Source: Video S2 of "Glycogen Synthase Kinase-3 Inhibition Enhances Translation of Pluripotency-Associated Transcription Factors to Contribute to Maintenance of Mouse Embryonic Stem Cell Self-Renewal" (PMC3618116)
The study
The authors block the kinase Gsk-3 in mouse embryonic stem cells, with chemical inhibitors or by gene knockout, and examine RNA and protein levels of pluripotency-associated transcription factors, including Nanog.

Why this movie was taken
It follows a Nanog reporter in living cells after Gsk-3 inhibition. The cells are Nanog-TNG mouse embryonic stem cells, in which GFP is under the control of the endogenous Nanog promoter. They were plated overnight in medium with serum and LIF, equilibrated for 1 h at 37°C on the confocal microscope, then given 3 µM of the Gsk-3 inhibitor CHIR99201 (as spelled in the paper). Video S1 is the matching DMSO control. Single panel; the dark blue, purple, red and orange colours look like a false-colour intensity scale for GFP, but the paper gives no colour key. One image every 10 min for a stated 24 h (the file's 157 frames would make about 26 h), played at 10 frames per second. No clock or scale bar is visible in the frames seen.

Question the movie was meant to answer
Does Nanog reporter signal change in these cells after the Gsk-3 inhibitor is added, and if so, when and in which cells?

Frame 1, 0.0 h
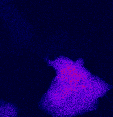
Mouse embryonic stem cells stay pluripotent through a network of transcription factors, including Oct4, Sox2 and Nanog, supported here by LIF (acting through Stat3) and serum. Other work shows that Nanog fluctuates in serum and LIF, so sister cells can sit in high or low states. Active Gsk-3 normally marks β-catenin for destruction, leaving Tcf3 free to repress targets that include Nanog. It also destabilises other proteins, such as c-Myc. Inhibiting it could therefore raise Nanog transcription, and this experiment tests whether and where that happens. GFP reports promoter output rather than Nanog protein. It must be made and must mature before it shows, and because it is long-lived (no decay over 6 h in this type of reporter cell, PMC3602340), it would reveal a rise better than a fall.

At the start, a compact colony already has its Nanog promoter on: GFP fills the cells at a moderate level, strongest toward the middle, where thicker or overlapping cells could also add signal. Individual cell borders are not resolved, as expected for tightly adherent cells with diffuse GFP, and short protrusions at the colony edge suggest attached, spreading cells. A neighbouring group is dimmer, perhaps expressing less Nanog or lying partly out of focus. Across from it, another cell or group rises only just above background, so the dark surroundings are not all empty and hold at least one body that is Nanog-low or out of focus. This is the baseline; any drug effect has yet to appear.

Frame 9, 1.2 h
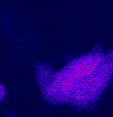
The colony changes shape well before its Nanog promoter shows any lasting response. The cells draw the pointed outline into a broader, rounder mass, probably through actin-based protrusion and shifting cell-cell contacts. A thin lobe spreads from one flank; it is so much dimmer than the colony that it could be a separate cell as easily as a protrusion. Cells given only DMSO in the matching control also shift and reshape over this period, so the motility cannot be credited to the inhibitor. Another GFP-positive cell briefly enters beside the colony at about 0.8 h.

GFP seems to climb in the colony's core until about 0.8 h, then returns close to its starting level by 1.2 h. Stable GFP would not disappear that fast, the edges blur as the signal drops, and the control cells dim over the same first hour or so, so a change in focus or cell thickness explains this better than a pulse of transcription. The dimmer neighbouring group also brightened and sharpened within half an hour, favouring the earlier out-of-focus explanation. β-catenin may already be accumulating, as other work finds within hours of Gsk-3 inhibition, but new GFP must still be transcribed, translated and matured, so little reporter response is expected yet.

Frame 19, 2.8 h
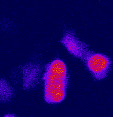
The colony comes apart into individual cells and small groups, and one cell probably divides. A gap opens between cells at 1.7 h beside a bright, rounded oval cell. By 1.8 h two small, equally bright round bodies lie in that cell's place, as expected of mitotic rounding and cytokinesis, although without a DNA marker two overlapping cells sliding apart remain possible. By 2.0 h a closely joined group of probably two or three cells, a small single cell (perhaps one of the daughters) and another group stand apart, with a thin strand still linking two of them. The strand is gone by 2.3 h, probably a retraction fibre or membrane tether pulled out as contacts released. The small cell then stretches back and touches the other group, so contacts are being remade as well as lost. In the DMSO control, cells also round up, separate and in places divide at about 1.5 to 2.3 h, so this scattering is not specific to the drug; in other work, Gsk-3 inhibition favours compact ES colonies (PMC3335080).

GFP per cell area rises by roughly a third from 1.5 h, but the total across the field stays constant as the cells shrink into rounder shapes. Rounding and sharper focus therefore explain it better than new Nanog transcription. A dim cell beside the joined group stays dim, being either Nanog-low or out of focus.

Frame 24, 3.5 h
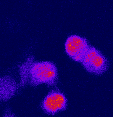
A cell in the elongated group probably divides. It rounds up by 3.1 h into a smooth, bright sphere between dimmer neighbours. By 3.4 h two similarly bright bodies lie on either side of its former position, with a narrow gap between them. Rounding for some 20 to 30 minutes and then splitting within one 10-minute step fits mitosis, when cortical actomyosin tension rounds the cell before cytokinesis. Without a DNA marker, two overlapping cells sliding apart remain possible. By 3.5 h the upper product has dimmed against its neighbour, probably as it flattens or moves out of focus, while the lower stays round.

Division would pass similar GFP concentrations to both daughters, so their matching brightness is probably inherited. In the other group, the stretched cell brightens as it rounds while its partner dims, again fitting shape or focus. No sustained Nanog reporter response is evident. A dim cell briefly reaches toward the dividing group, then withdraws.

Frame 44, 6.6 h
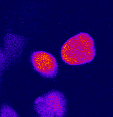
The small group that had remade contact now compacts. Its two lobes draw together from 4.6 h, and by 6.6 h they form one smooth mass, briefly notched at 6.2 h where two bodies still meet. Strengthened cadherin adhesion and cortical tension probably drive this. Since Gsk-3 inhibition favours compact ES colonies in other work, it fits the drug better than the earlier scattering did, though the other cells stay apart.

The probable daughters exchange brightness. By 4.0 h the upper one brightens while the lower starts to spread and dim, too fast for stable GFP, so thickness and focus best explain the switch. The upper daughter loses its dim neighbour, which migrates away and remains dim. It then dips at 5.1 h and brightens again by 6.2 h.

The compacted group holds higher GFP for about two hours, making it the first candidate for sustained Nanog promoter activation. However, thickening and sharper focus could still account for it, and the response is not shared by all cells.

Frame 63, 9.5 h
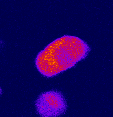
The two bright groups rebuild a colony. The bright probable daughter and the compacted group close the gap between them, touch at about 8.0 h and share a broad neck by 8.6 h. By 9.1 h they form one elongated mass, whose outline smooths further by 9.5 h. Cadherin contacts probably spread along the new junction while cortical tension draws in the free surface. The daughter's end stays brighter, with a fairly sharp step at 9.1 h, so the cells have adhered rather than fused; shared cytoplasm would let GFP even out. On the opposite side, the group pushes out a blurred lobe at 7.5 to 8.0 h, then draws it in.

Nanog reporter signal does not keep climbing. The compacted group holds or dims slightly, weakening it as a candidate for activation, and the brightest band near the junction may reflect overlapping cells. The lower group rounds up but stays dimmer and blurred, while the faint neighbours largely leave view. Reassembly fits Gsk-3 inhibition, but ES cells also aggregate without it.

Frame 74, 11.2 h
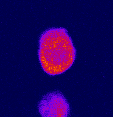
The rejoined colony keeps compacting and its cells probably rearrange. It shortens from an elongated mass into a nearly round one by 10.5 h, losing most of the shallow waist at the junction, then lengthens along a new axis by 11.2 h, with a small bulge at its far end. Expanding cadherin contacts and cortical tension probably drive the rounding, while the later change suggests that cells still slide past one another or the whole colony turns.

The brightest GFP shifts from the junction band into a crescent around the probable daughter's end, beside a persistently dimmer interior. The brighter cell or cells may be spreading around their neighbours, as adhesive cells do when they enlarge shared contacts, though turning or a shifted focal plane could give the same pattern.

Nanog reporter signal stays uneven and level within this interval, but it now holds at nearly twice the starting value across the colony. Much of that gain came while the spread cells rounded up, so after 11 h of inhibitor the higher plateau is real while its promoter origin is not established. The blurred lower group dips at 10.9 h and brightens on one side by 11.2 h, too quickly and locally to indicate promoter activation.

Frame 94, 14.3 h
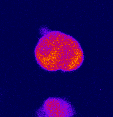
The colony briefly loosens, then compacts again. Its smooth edge breaks into lobes from 12.0 h, and by 13.2 h several knob-like bodies bulge out, so individual cells are probably rounding and pulling against their contacts. By 13.8 h a cell, or a large protrusion from one, reaches outward as a long arm with a rounded tip. By 14.3 h only a blurred stub remains beside a smooth, rounder colony. Actin-driven extension followed by contraction, with cadherin contacts still anchoring the base, could explain this failed exit, though part of the arm may have left the focal plane.

The brightest GFP, gathered in one patch at 11.7 h, now lies in two domains flanking a shallow notch. They could be daughters of one Nanog-high cell, but no division is visible; rearrangement is equally possible. The colony's area in view grows by about a quarter from 11.7 h while GFP in its interior stays level, so GFP-positive cells are growing, spreading or entering the focal plane without further concentrating the reporter. Beside the lower group, a small, dimmer cell appears at 12.5 h and later blurs against it.

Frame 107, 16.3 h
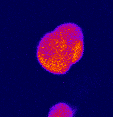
The colony stays together while its cells rearrange, and a very Nanog-low cell moves past it. The stub of the earlier arm is gone by 14.6 h, and from 14.9 h a dimmer cell or small cell group bulges from the same side. A cleft separates it from a neighbouring lobe at 15.4 h. The neighbour then flattens back into the colony, while the dim dome keeps protruding to 16.3 h. Local cortical contraction against cadherin contacts probably drives this, with some turning: the two bright domains and the notch between them, smoothed over and then reopened, shift in the same direction around the rim. Those domains persist, and one meets the dim dome at a sharp step, which favours real differences in Nanog promoter output between cells over focus flicker. Colony GFP holds at about twice its starting level without a further jump.

In the lower group a cell rounds up brightly by 14.6 h, and at 14.8 h separate rounded bodies and a small fragment lie in its place. This is probably a division, though separating cells or fragmentation of one are possible. The bodies rejoin by 14.9 to 15.1 h, and the group rounds up again, brighter as its outline sharpens but still below the colony.

A body about one cell wide, only faintly above background, drifts in from the field's edge and crosses the gap between the lower group and the colony between 15.4 and 16.0 h. It is probably a Nanog-low cell, or one out of focus.

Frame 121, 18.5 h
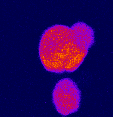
The colony keeps its Nanog-high cells together while a dimmer cell, or small cell group, pushes farther out from the opposite side. The dome there dims and blurs by 17.1 h, too fast for loss of stable GFP, so it has probably shifted focus or been replaced in view by a dimmer neighbour. It sends out a short, pointed protrusion at 17.4 h, withdraws it, and rounds into a distinct bulge by 18.5 h. Cortical tension probably rounds it while cadherin contacts hold its base. As its outline firms up it stays dim, which supports lower Nanog promoter output, though some defocus remains.

The two bright domains persist; the notch between them smooths over, then reopens slightly.

The faint, probably Nanog-low cell settles against the lower group, forming a pale cap on its flank at 17.5 to 17.8 h. The lower group approaches and backs off before moving quickly toward the colony between 18.2 and 18.5 h. It now forms a whole, dimmer oval separated by a narrow gap, with a faint body at the side of that gap. Active crawling could explain the approach, as could release of a distant attachment. GFP levels show no clear further rise in either group, although the colony's area in view keeps growing.

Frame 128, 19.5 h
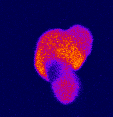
The lower group attaches to the colony, and the two enclose a nearly dark, rounded body that is very probably a Nanog-low cell. At 18.6 h a faint body lies in the open cleft between them. By 18.8 h it is squeezed between their facing surfaces, which curve around it, and by 18.9 h a similar round body sits on the other side of the contact. A pocket of medium would neither appear in an open cleft nor indent its neighbours, and the body stays brighter than open medium. If this is one cell, it slipped through the closing gap; two separate faint cells are possible, and scattered light from the bright neighbours probably adds to the haze. It narrows by 19.5 h.

The lower group sends a pointed protrusion across the gap by 18.8 h and touches the rim beside one bright domain by about 19 h. A broad neck joins them by 19.5 h, probably as cadherin adhesions spread along the new contact. A step in GFP remains across the join, so the cells adhere without mixing cytoplasm. Meanwhile the other bright domain stretches into an arm around the dark body.

The dim bulge sinks partly back into the colony. Both bright domains look slightly brighter at 19.5 h, but contraction or crowding could thicken them; a sustained Nanog reporter rise must outlast this reshaping.

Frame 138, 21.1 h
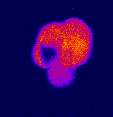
The colony seals around the dark, probably Nanog-low cell and draws the lower group in. By 20.0 h the bright arm has thinned and reached the lower group, closing the ring. The join then broadens and the lower group shortens to a knob, as expected if cadherin contacts spread while cortical tension pulls the surfaces together. The knob stays dimmer, so its lower reporter level survives adhesion. The enclosed body goes from crescent to nearly round by 20.8 h, as a squeezed cell would when its neighbours relax. Its centre stays slightly above the level of open medium, but light from the bright ring could supply that, so a fluid pocket beside the cell is not excluded.

The dim bulge reaches almost the colony's level within about half an hour, too fast for promoter activation. Brighter cells probably moved into it or into focus, which weakens my reading of it as stably Nanog-low.

The two brightest domains lose their sharp edges, and moderately high GFP now covers more of the colony. Since peak signal does not rise, redistribution explains this better than a new Nanog response. Another GFP-positive cell briefly enters at the edge of view.

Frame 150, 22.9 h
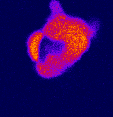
The colony opens its ring around the dark space and closes it again. The bright arm loses its hold on the lower group by 22.0 h and recoils into a knob, probably by actomyosin contraction. It then spreads back as a thicker crescent, almost touching the lower group at 22.6 h and meeting it by 22.9 h. A narrow cleft beside the colony suggests the crescent is a single Nanog-high cell.

While the ring is open, the dark space neither empties nor collapses. It keeps a distinct face toward the medium, with haze above background, and both neighbours curve around it. This again favours a Nanog-low cell over a pocket of medium, though out-of-focus light could add haze. A second, somewhat brighter zone beside it from 21.5 h may be another low-expressing cell or part of the colony out of focus.

The arm brightens as it shortens, too fast for new transcription. The lower group brightens more gradually, a possible reporter rise, but its edges also sharpen. By 22.9 h a dim protrusion or cell reaches out from the far rim.

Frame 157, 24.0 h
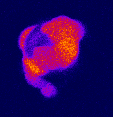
The lower end of the colony loosens, frees a small part of itself and takes it back. The lower group dims and bulges outward at 23.1 h, and by 23.2 h a blurred round body hangs from it. Two similarly dim, rounded bodies appear by 23.4 h. They could be daughters of a division, but each is nearly as large as the earlier body, so two overlapping cells separating and coming into focus is at least as likely. One stands almost free at 23.7 h, then both reattach, probably through cadherin contacts, and form a tail ending in a knob.

The bright crescent thins into a taut strip along the ring as a bright patch appears at its lower base. Cell movement or refocusing explains that patch better than promoter activation within 20 minutes. Faint GFP spreads through most of the dark space, supporting a Nanog-low cell there, though out-of-focus light remains possible. The far-rim protrusion rounds into a nearly separate body at 23.1 h, then withdraws or leaves focus.

At 24 h of inhibitor, Nanog reporter output remains uneven and shows no new rise in this last hour, but GFP across the colony stands at about twice its level at the start.

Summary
Mouse embryonic stem cells keep Nanog on through a transcription-factor network. In other work, Gsk-3 inhibition stabilises β-catenin and raises Nanog transcription by relieving Tcf3 repression (PMC3465555). Here the Nanog promoter is already active at 0 h, with moderate GFP across a spread colony. The cells then round up and scatter (1.7–2.8 h), with probable divisions at 1.8 and 3.4 h. One group compacts by 6.6 h, touches the bright probable daughter at about 8.0 h and rebuilds a colony that rounds by 10.5 h, probably through cadherin adhesion and cortical tension. Cells keep rearranging: an arm extends and is lost from view (13.8–14.3 h), a dimmer bulge protrudes, and a lower-group cell probably divides at 14.8 h. The dimmer group attaches by 19.5 h, trapping a nearly dark body that is very probably a Nanog-low cell. The ring opens and recloses (22.0–22.9 h), and a tail forms by 24 h.

GFP per cell area roughly doubles in two phases. It rises about 1.6-fold by 2–3 h while total GFP in view stays constant, so cell rounding concentrates what was there. It then creeps to about twice the starting level by 15 h and holds. Total GFP in view starts to rise after about 6 h and more than doubles by 24 h, largely because the GFP-positive area grows and the lower group comes fully into view.

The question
The movie answers this partly. Nanog reporter signal is about twofold higher late than early, but the early step tracks rounding. The best candidate for new reporter output is the gradual gain after about 6 h, when the rounded cells hold or raise their GFP while their total increases; cell growth, division and focus contribute. The highest signal lies in a few domains of the main colony; the lower group, tail and dark body stay dimmer. The background rises only slightly, and equally in the control, so it does not explain the gain.

In the DMSO control, cells start dimmer, also brighten briefly as they round up at 1.5–2.3 h, fade almost to background from about 4 to 11 h, and later show weak GFP in most cells with a few bright ones, often rounded. GFP per cell area there does not rise steadily. This favours an inhibitor effect, but the control's fading is faster than stable GFP should allow, so it probably lost focus. With one field per condition and different starting levels, the rise cannot be firmly attributed to Gsk-3 inhibition.

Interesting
1. A nearly dark, rounded body becomes enclosed by Nanog-high cells (19–24 h). A faint cell-sized body crosses the gap at 15–16 h, lies beside the lower group at 17–18 h and sits in the closing cleft at 18.6 h, so the dark region is very probably a Nanog-low cell rather than fluid. Confidence is fairly high, lower that it is one cell throughout. A membrane dye, nuclear marker and z-stacks would decide.

2. Cells scatter and then reassemble while inhibitor is present. The scattering is shared with the control, so handling or recovery on the microscope is likelier than the drug. The smooth, compact colony contrasts with the looser, spread control cells, and other work finds that CHIR99021 increases membrane β-catenin and compact morphology (PMC3335080). Confidence in the movement is high, in the cause low to moderate. Test with more fields, E-cadherin imaging, and β-catenin mutants lacking either adhesion or transcriptional function.

3. Bright and dim regions persist beside each other for hours, with steps at contacts. Promoter states may be inherited, so the inhibitor might raise output without making it uniform. I am moderately confident the differences are real, less so that they are inherited. Because this GFP outlives Nanog by hours (PMC3602340), test with a constitutive nuclear reporter, lineage tracking, and a short-lived Nanog reporter.

